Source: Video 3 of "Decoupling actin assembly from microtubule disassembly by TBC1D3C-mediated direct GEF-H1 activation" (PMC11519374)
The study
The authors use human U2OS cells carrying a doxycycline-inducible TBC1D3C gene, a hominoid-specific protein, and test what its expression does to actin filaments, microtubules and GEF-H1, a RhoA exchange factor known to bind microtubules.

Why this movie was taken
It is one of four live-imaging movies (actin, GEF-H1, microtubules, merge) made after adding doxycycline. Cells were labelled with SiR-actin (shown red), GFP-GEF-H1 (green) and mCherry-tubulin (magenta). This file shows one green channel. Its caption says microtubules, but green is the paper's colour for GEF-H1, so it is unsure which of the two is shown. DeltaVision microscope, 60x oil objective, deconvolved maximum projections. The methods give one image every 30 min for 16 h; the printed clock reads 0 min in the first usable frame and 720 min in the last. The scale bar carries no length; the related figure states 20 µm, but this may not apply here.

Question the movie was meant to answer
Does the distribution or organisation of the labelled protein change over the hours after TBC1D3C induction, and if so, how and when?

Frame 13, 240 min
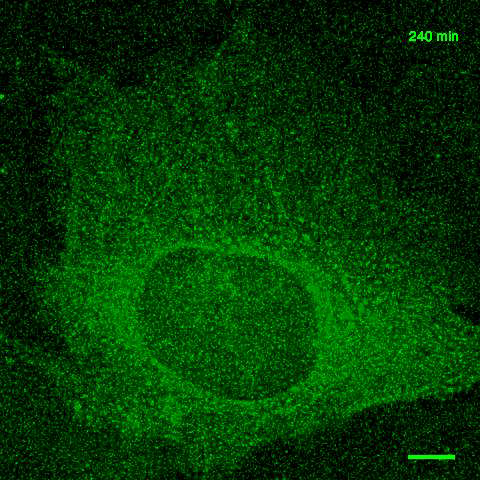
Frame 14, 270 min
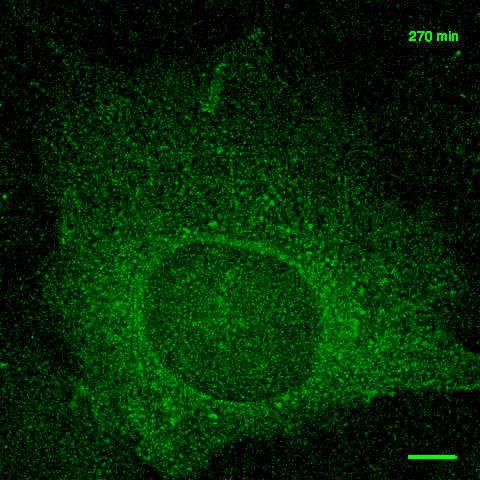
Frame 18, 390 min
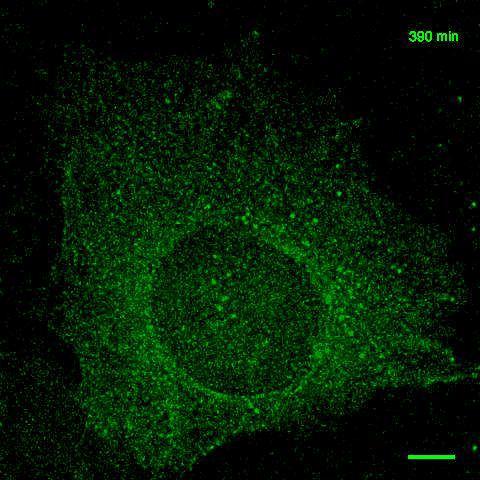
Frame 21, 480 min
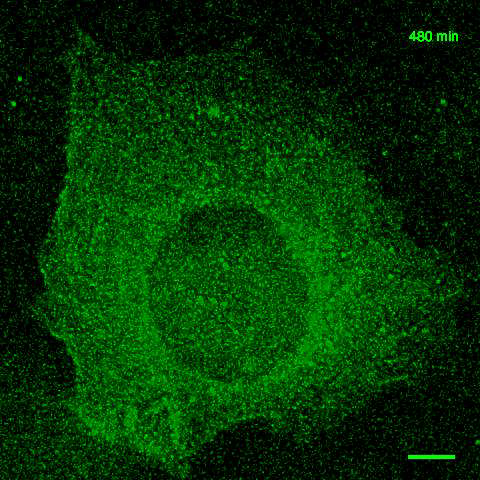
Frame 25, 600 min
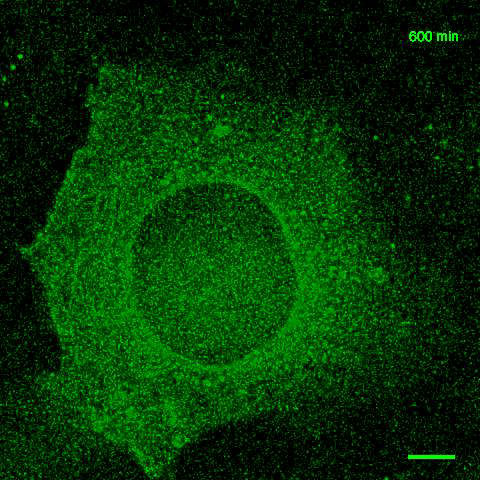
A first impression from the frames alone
GEF-H1 loses its outward filament pattern within about 30 min on the printed clock and does not regain it, while tubulin at the matching shape stays radial. Seen: fine outward streaks fill this lamella to 180-210 min. By 240 min the fill is diffuse, and later frames with cleaner background (270-390 min) do not recover the streaks. From the earlier notes: the tubulin channel at the 240 min shape still shows outward microtubules there. Established: GEF-H1 binds microtubules, and release is linked to RhoA activation. Inference: GEF-H1 detaches from intact microtubules, abruptly rather than gradually. No rounding or collapse follows, so release does not lead to obvious global contraction. The loss also coincides with arm extension, so polarisation rather than TBC1D3C could be the trigger.

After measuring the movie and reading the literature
GEF-H1 streaks fade; channel clocks do not match
In the one cell filmed, GEF-H1 does lose its microtubule-like streaks after TBC1D3C is switched on, but the '30 minute' step skips a time point, a focus shift can mimic it, and the three colour channels carry the same printed times without showing the same moments.

What is missing comes first: this is 1 of 1 cell, with no uninduced movie, no raw planes and no tubulin image after the key frame. A blur test went against a confident reading.

GEF-H1 is a RhoA activator held on microtubules. The first reader saw its outward streaks vanish between 210 and 240 min and inferred abrupt detachment from intact microtubules. The streaks do vanish. Radial order falls from about 0.19 (frames 7-8) to 0.11 (frame 12), 0.07 (13) and nothing (14), and stays at 0.06 or less; tubulin gives 0.29-0.43. Intervals of neighbouring frames overlap, so order alone shows no step. It is also low in frames 1-5, before spreading, so it is not a pure measure of binding.

The printed clocks do not agree between channels. Tubulin consists of 12 distinct images stretched over 29 frames, GEF-H1 of 21, actin of 25. In 7 of 7 GEF-H1 frames from 7 to 13, fine texture matches a later-labelled tubulin frame (0.21-0.38) and not the same-labelled one (about zero). GEF-H1 labelled 240 min pairs with tubulin labelled 720 min, and by shape with actin labelled 360 min. Frames 12 and 13 are two acquisitions apart, about 60 min if actin is right; that clock rests on weaker matches.

With correct pairing, GEF-H1 correlates with microtubules at 0.40-0.47 through frame 12, then at 0.24 (0.16-0.31) at frame 13, while tubulin stays radial. This drop is significant and fairly sharp, which favours the reader. But blurring frames 11-12 by 2-3 pixels with added speckle gives the same drop, the nuclear rim sharpens from frame 13 to 15, and actin coherence falls nearby. Against focus alone, the rim later relaxes and no streaks return. Moderate haze is not enough to explain it, and bleed-through is unlikely.

Partial real detachment is the best single explanation (0.45), with focus close behind (0.35) and polarisation possible. The trigger and any RhoA effect are untested here. 'Tubulin stays radial' is seen to the match of frame 13 only.

The paper already states progressive release with microtubules intact, and supports it in fixed cells and by fractionation. Its review file shows a reviewer spotting misaligned nuclei and the authors admitting possible 'temporal shifts or Z-drift' in the last few intervals. The mismatch in fact starts by frame 7 and appears in Fig 6D. Release from standing microtubules is also shown for paclitaxel in PMC13751295. What is left is a caution and a re-pairing of frames, not new biology.

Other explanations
1. Focus/projection change as main cause, 0.35. For: 2-3 px blur plus speckle applied to frames 11-12 reproduces frame 13 or worse; nuclear-rim peak/outside ratio rises from 1.01-1.16 (frames 1-12) to 1.18, 1.28, 1.44 (13, 14, 15), and actin coherence falls nearby; a reviewer twice saw z-drift, and the authors finally allowed for it. Against: rim ratio returns to about 1.1 at frames 21-23 without return of radial order; tubulin at the match of frame 13 is still filamentous.
2. Polarisation/shape change without TBC1D3C, 0.12. The nucleus moves and the right arm extends at frames 12-13; needs uninduced cells.
3. Noise or bleaching alone, 0.08. Mean lamellar display signal in frames 21-29 (70-79) equals frames 10-13 (67-79), but display scaling may hide bleaching.
4. Microtubules lose order first: excluded at 1 of 1 matched late image (tubulin 29, order 0.287); untestable after it.
How fast (separate from cause): loss within one 30 min acquisition interval is not supported, since 12->13 skips a point. A fast fall over about 1-1.5 h (12->14, actin clock) remains open, about 0.4; slow decline over hours rests on the order measure only.

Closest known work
PMC11519374 (source, opened in passages): same conclusion, release with microtubules intact, called progressive; its review file admits possible temporal shift. Left as new: only the frame-by-frame re-pairing and the matched correlation, in 1 cell.
PMC13751295 (opened in passages), nearest outside paper: GFP-GEF-H1 and mCherry-tubulin live in U2OS; paclitaxel displaces GEF-H1 from standing microtubules, shown at 1 and 15 min; GEF-H1 avoids stable perinuclear microtubules, in line with the low slope over the nucleus here. Differs: drug acting on the lattice, not TBC1D3C.
PMC13559774 (abstract only): paclitaxel, rapid GEF-H1 dissociation and contraction.
PMC7842913 (abstract only): a bacterial effector activates GEF-H1 and stress fibres.

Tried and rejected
Same-clock GEF-H1/tubulin comparison: invalid for frames 7-13. Matching GEF-H1 frames after 13 to tubulin: no fine match (0.02-0.05), so no late test. My own first reading, 'gradual, not a step', is narrowed: order declines gradually but correlation drops at 12->13. Focus as a minor rival: raised after the blur test reproduced the drop. GEF-H1/actin fine match: weak, failed for frames 10, 11 and 14. Left, right and bottom sectors also lose order but change shape. Centre errors of 15 px do not change the trend.

